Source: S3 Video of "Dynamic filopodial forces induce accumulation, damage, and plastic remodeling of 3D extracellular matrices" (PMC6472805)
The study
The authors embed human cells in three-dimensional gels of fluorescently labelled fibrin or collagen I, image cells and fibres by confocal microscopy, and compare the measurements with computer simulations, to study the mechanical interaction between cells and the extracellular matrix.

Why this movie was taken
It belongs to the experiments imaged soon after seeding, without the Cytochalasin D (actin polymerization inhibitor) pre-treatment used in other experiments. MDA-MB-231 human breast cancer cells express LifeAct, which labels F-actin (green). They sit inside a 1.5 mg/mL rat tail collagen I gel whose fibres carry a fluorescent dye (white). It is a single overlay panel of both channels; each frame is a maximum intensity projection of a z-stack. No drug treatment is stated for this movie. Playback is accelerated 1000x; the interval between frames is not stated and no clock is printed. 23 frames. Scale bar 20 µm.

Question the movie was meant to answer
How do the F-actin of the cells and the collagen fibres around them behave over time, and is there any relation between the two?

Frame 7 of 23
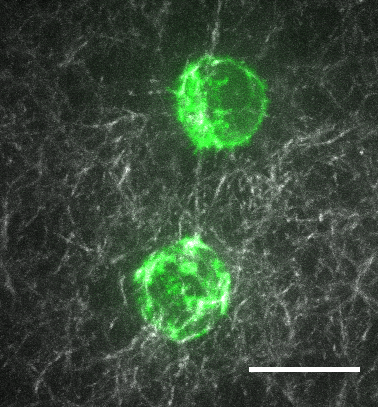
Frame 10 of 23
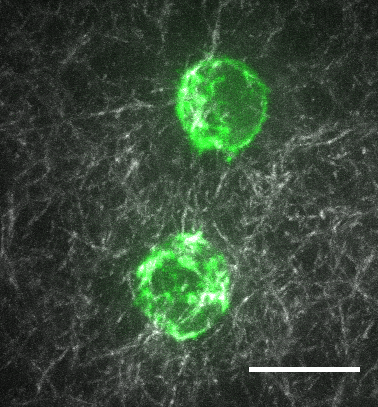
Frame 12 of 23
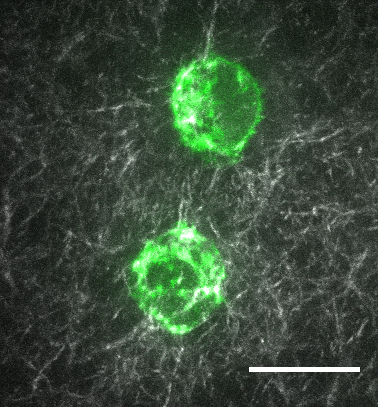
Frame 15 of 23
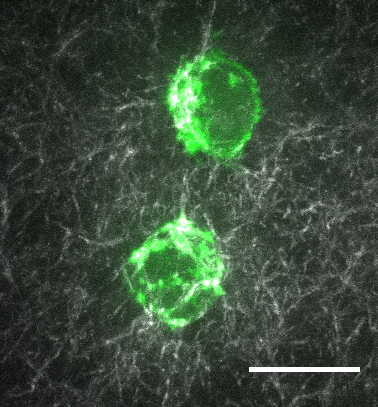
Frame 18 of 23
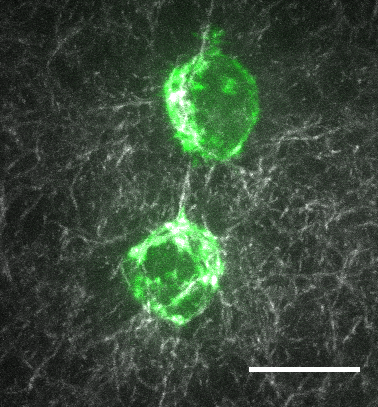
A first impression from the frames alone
Two strands zip into one line, then split again around the withdrawing actin tip. Seen: two strands form an open arch over the apex in frames 5-9. They converge by frames 13-16 and form one straight line by frame 18. In frames 20-21 the actin tip seems to sit to one side of the strand before shortening, and two branches reappear and stay distinct through frame 23, although the strand has straightened again. Inference: the bundling is probably elastic and held by the cell, without permanent fibre-fibre bonding. A tip wedged between the strands could also help to part them.

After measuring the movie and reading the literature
Two collagen strands close, then partly reopen
In one event at one breast cancer cell, two collagen strands just outside the cell drew together until they could not be told apart and then reopened by about one micrometre, with no clear link to the length of the cell's actin spike.

The tests needed for a mechanism cannot be run: the movie is a projection, no drug was added at the bundled stage, and the other two experimental movies hide the fibres under displacement overlays. What follows is one event at one of two cells in one movie.

The lower cell meets a small collagen arch, open in frames 5-12, whose two sides draw together as the actin-rich apex advances into it. Fitting two lines close to the cell, the gap falls from 1.35 µm in frame 11 to 0.69 µm in frame 14. It is unresolved in frames 15-17, where gaps below roughly 0.4-0.5 µm cannot be measured, and rises to 0.93 and 1.06 µm in frames 20 and 21. Those two frames favour two lines at every line width tried; frame 19 does so strongly at two of three widths and frame 18 only weakly. In frames 22-23 two peaks are visible but the fit does not require them. Closing and reopening are therefore seen; lasting separation to the end is not secured.

Several results speak against a strong reading. Gap and tip length do not correlate. A strand above the upper cell also narrows and slightly rewidens at similar times, though less, so a shared change in focus or gel could contribute. The timing is uncertain: the firm reopening coincides with tip shortening, while frame 19 hints that it began at full length. The tip lies along the right branch, not midway, and the gap is widest when the tip is short, so a simple wedge is weak. Actin leak is too small to create the right branch.

The best reading, at about 45%, is that the advancing apex brings two strands side by side and a later shift of the apex lets their near ends part. 'Elastic' and 'no permanent bonding' are untested: contact between the strands was never shown, and strands at different depths could look the same. The right strand also cannot be followed through the unresolved frames.

The source figures opened give bulk displacement, density and strain, or actin protrusions in what appears to be this same field; none shows strands closing and reopening. The Discussion speculates that fibres split. The nearest paper opened found that young collagen bundles between cells of this line partly relax after Cytochalasin D. What remains new is one small untreated example, ordinary in kind and of low interest until repeated in depth-resolved data.

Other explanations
1. Projection or focus: strands at different depths overlap and separate sideways, or sharpness changes. FOR: maximum projection; parallel change in the control strand. AGAINST: the apex gap reaches 1.06 µm with dBIC 57-96, above the control. About 30%.
2. New strand: the later right branch is a different recruited fibre. FOR: identity is lost in f15-17. About 15%.
3. Actin tip parts or carries the strands. FOR: a gap is measurable in f19, at greatest tip length. AGAINST: the tip follows the right branch, not the middle, and the gap is largest in f21 when the tip is short. About 10%.
4. Bleed-through as the right branch: rejected as main cause.
First reader's order (split as the tip withdraws): the firm frames, f20-21, do coincide with withdrawal; f19 suggests it began one frame earlier, at full length. This rests on one frame and depends on assumed line width (dBIC 78/51/18).

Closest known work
Nearest: PMC5635002 (opened as search passages). MDA-MB-231 pairs in collagen form bundles within an hour; after Cytochalasin D young bundles dim most and permanence rises with time; its model has fibre merging (treated as irreversible) and peeling at branch points. Same: cell line, collagen I, early bundle, partial reversibility. Left as new: only that one pair of strands is seen to close and reopen in an untreated cell.
PMC6472805 (source, opened): recoverability index, speculative splitting; no such event.
PMC9098560 (opened as passages): bladder cancer protrusions push and pull collagen, retraction relaxes fibres; no splitting.
PMC6414652 (abstract only): stretch and recoil of synthetic fibres.

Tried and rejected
My earlier claim that reopening clearly preceded withdrawal was narrowed: f18 is within the control range and f19 depends on line width. My earlier claim that the outer strand never merges was reduced to suggestive. Tip-length correlation: none. Wide-window fits caught fibres 8-15 px away and assumed independent pixel noise, so their dBIC was not used. The narrow fit also caught neighbours in some frames, e.g. rows 207-214 in f15-17 and f22. Bootstrap intervals cover fit noise only, not identity or depth. The gel shifts gradually by about 11-26 px left, but little between f16 and f23. Bleed-through rejected as main cause. S1 and S2 cannot test it. Not possible here: z-resolved fibres, Cytochalasin D or blebbistatin at the bundled stage, frame interval.

